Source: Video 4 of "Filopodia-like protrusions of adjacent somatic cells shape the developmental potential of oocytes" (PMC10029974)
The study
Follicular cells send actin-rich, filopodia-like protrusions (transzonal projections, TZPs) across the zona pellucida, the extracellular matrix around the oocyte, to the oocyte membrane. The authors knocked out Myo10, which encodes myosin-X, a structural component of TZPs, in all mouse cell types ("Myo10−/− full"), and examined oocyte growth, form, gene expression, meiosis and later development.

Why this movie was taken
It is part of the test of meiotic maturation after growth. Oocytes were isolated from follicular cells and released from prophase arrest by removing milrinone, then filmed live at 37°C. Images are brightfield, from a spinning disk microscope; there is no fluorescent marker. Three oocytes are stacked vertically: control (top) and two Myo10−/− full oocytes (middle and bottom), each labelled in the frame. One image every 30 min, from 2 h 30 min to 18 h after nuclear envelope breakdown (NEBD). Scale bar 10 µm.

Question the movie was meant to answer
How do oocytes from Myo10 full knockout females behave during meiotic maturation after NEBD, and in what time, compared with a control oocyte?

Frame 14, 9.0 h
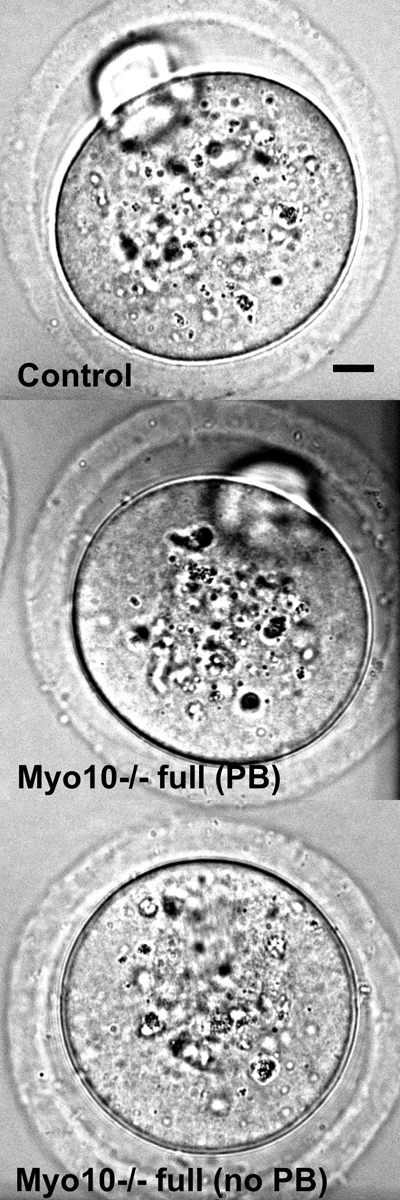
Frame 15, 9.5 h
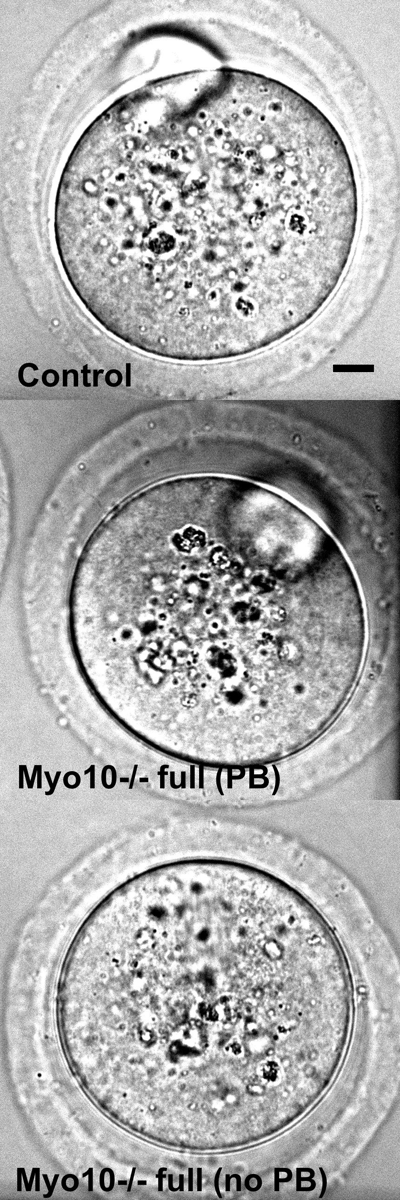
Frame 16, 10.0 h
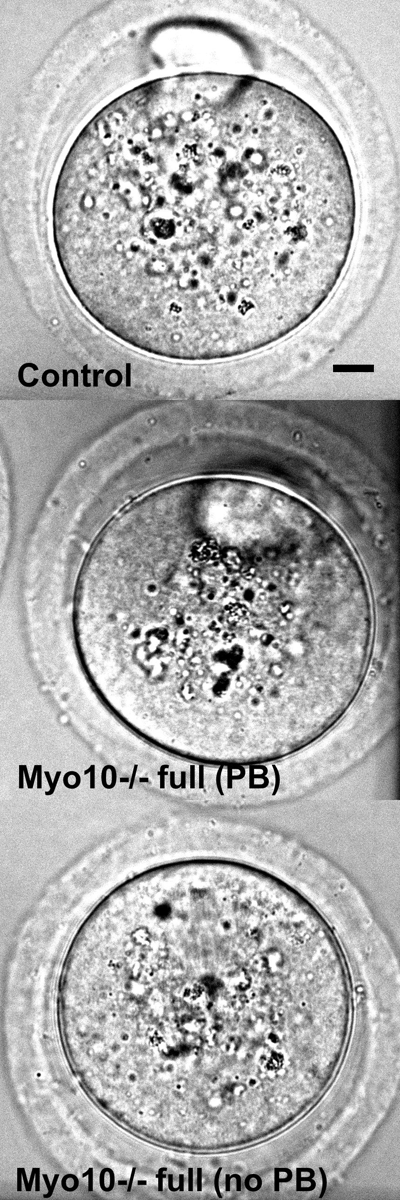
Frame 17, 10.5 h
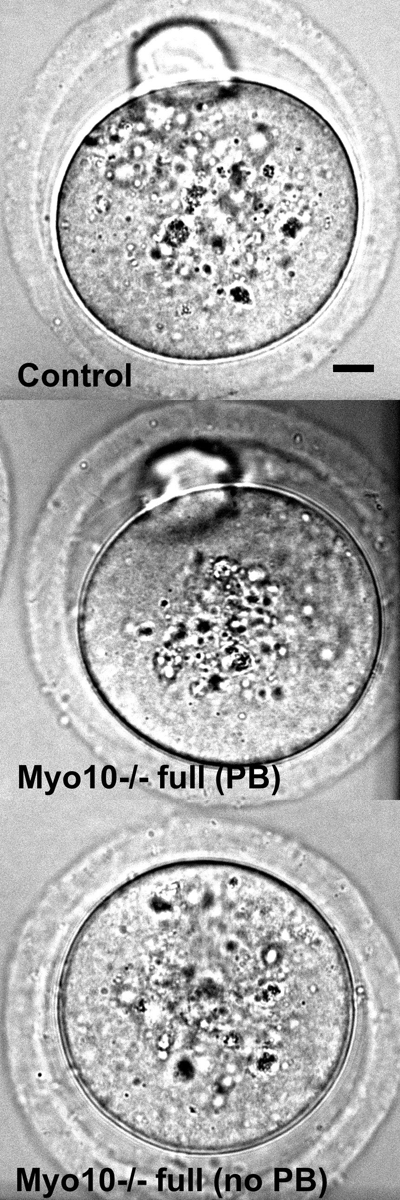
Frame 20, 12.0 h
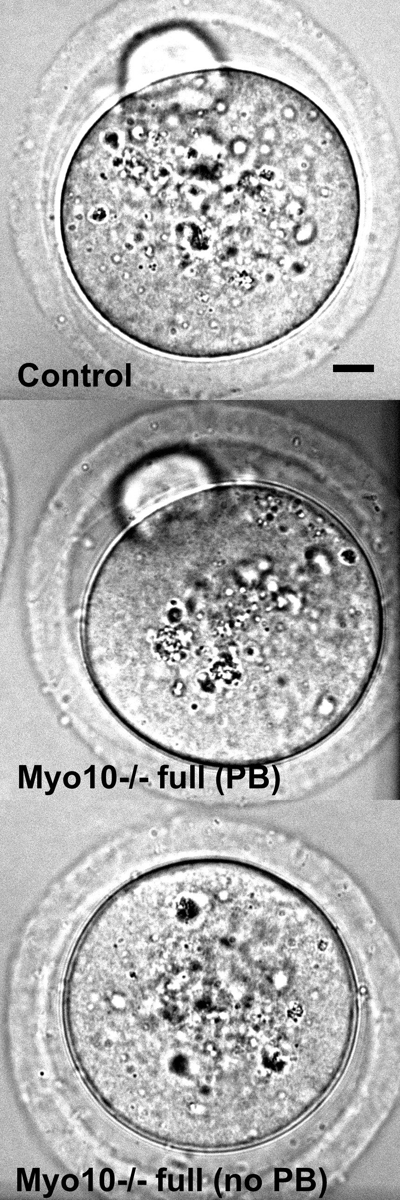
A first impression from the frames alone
Polar body seems to slide across the oocyte while the internal inclusions barely turn. Between 10 and 10.5 h the polar body shifts sideways by most of its width, roughly 15 µm, from overlying the oocyte to lying mostly in profile. Several clumps in the cluster can apparently be matched across the same interval: the granular clump at the top, its bright neighbour and the lower clumps. They move only a few µm, the other way. A simple roll of the whole oocyte should replace or carry along that constellation, so this weakens the rolling explanation in Note 8. Possible causes (inference) are a polar body pivoting on its stalk or midbody, a cortex moving over the cytoplasm, or a polar body already free in the perivitelline space. The matching of clumps by eye at 30-min sampling is uncertain.

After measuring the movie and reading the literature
Polar body slides while egg granules barely turn
In one mutant mouse egg the newly formed polar body slides about 15 micrometres and then 8 more in two successive half-hours; in the second half-hour the granules inside measurably stay almost still, but in the first half-hour, the one reported, their stillness could not be shown.

When a mouse oocyte finishes its first meiotic division it buds off a polar body. In the middle oocyte of Video 4 that polar body does not stay put. The test the reader's claim needs, that the inclusions stay matched while it slides, came out against for the interval named: between 10 and 10.5 h two automatic matches are no better than chance (0.46 against a null limit of 0.56; 8.0 against 8.0). The slide itself is real: about 15 µm, or 17 µm relative to the oocyte, with a steady zona and steady brightness. By eye, eleven clumps turn only about 3°, and their apparent opposite motion is mostly the oocyte shifting.

The next interval, 10.5 to 11 h, still inside the reader's window, does support the claim. The polar body moves about 8 µm and turns about 14°, while the inclusions match above chance in both tests (0.67 and 10.0), with about 5° turn in the texture match. The polar body is in profile in both frames, so a roll of the whole egg should have turned them more. That is 1 oocyte and 1 of 2 intervals, chosen after seeing all pairs.

The other movies give partial support. The exact pattern is measured in 0 of 4 polar-body oocytes of V5 and V6. In V6 control the chromosomes move about 19 µm while inclusions hold still (0.71 against 0.63), but there the polar body is the part that stays, by eye, and it changes look in that frame. In V6 mutant the chromosomes move about 36 µm, but no inclusion pair beats chance (0 of 14) and the 14-15 pair fits a 25° turn, as a roll would give. The V5 mutant spindle leaves the polar body by eye. Polar-body movement by eye in the Video 4 control argues against a Myo10 effect.

So: seen, a sliding polar body and, in one interval, nearly still inclusions. Untested: release, stalk, cortex, and roll out of plane, since there is one brightfield plane and no membrane or midbody label. A loosened or freed polar body is the likeliest cause, by inference.

The source paper shows the two end positions in Fig 4A without comment; Fig 5 and the passages read do not discuss drift. That the human spindle and polar body fall out of register is known, as is displacement of the mouse second polar body. This is a modest new case of a known behaviour.

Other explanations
1. Whole-oocyte roll (about 20%, mostly for frames 14-17). For: inclusions match no better than chance in 14-17; new peripheral vesicles appear at the upper right in frames 17-18; a roll about an in-plane axis moves mid-plane inclusions in z, so small in-plane shifts do not exclude it. Against: frames 17-18 measured; a ring-shaped clump at the left appears to persist in frames 15-18 (by eye).
2. Pivot on a midbody stalk: a sub-case of the best explanation, untested. A bright speck lies right of the polar body in frames 17-20 but may be debris or a fragment.
3. Cortex sliding over the cytoplasm with the polar body attached (about 10%). For: V6 control chromosomes move over still inclusions. Against: its polar body did not go with them.
4. Frame jump, crop shift or focus step: not supported; zona shift at most 2 px, steady intensity. Focus was not measured separately.
5. Effect of Myo10 loss: not supported. The control polar body in Video 4 also shifts, from upper left to top over frames 14-16, by eye, and the measured V6 case is a control. No rates can be compared.

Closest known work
Nearest opened: PMC11645447 (passages read): human metaphase II spindles are scored at 0-180° from the polar body, and their relative position depends on cytoplasmic maturation and mechanical denudation. Same: polar body and spindle are not locked together. Differs: human, single time point, no inclusions. Left as new: only a time-lapse of the first polar body sliding over matched inclusions, in 1 oocyte and 1 interval.
PMC11741683 (passages read): the mouse second polar body 'can be displaced from its original position'. Same: displacement in mouse. Differs: second polar body, zygote.
PMC12401136 (passages read): bovine polar body and spindle may not always be adjacent; spindle moves fluidly when pushed. Differs: injection experiment.
PMC6168559 (passages read): mouse anaphase I spindle migration and protrusion; no later drift in the passages returned. It cites Yi 2011 on cytoplasmic streaming, which I did not open.
Abstract only: PMC10936925, spindle not always aligned with human polar body; PMC7760350, first polar body midbody remnant tethers polar bodies in ascidians.

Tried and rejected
Direct pixel block matching: best correlation 0.14-0.18 even in calm pairs, uninformative. A full-resolution energy-map run returned no output and was rerun downsampled with a null. Local patch matching of single clumps does not back the by-eye matches. Clump-position matching sits at the null limit for 16-17. The circle fit has 2-4 px median error in frames 14-20, so shifts below about 1 µm mean nothing. In a check the fitted angles are noisy even in calm pairs (up to 20°), so its angle for 17-18 is weak and the turn rests on a check. Frames 17-18 were picked out after seeing all pairs. V1-V3 were not opened: by caption they are stained projections or cleared ovaries.

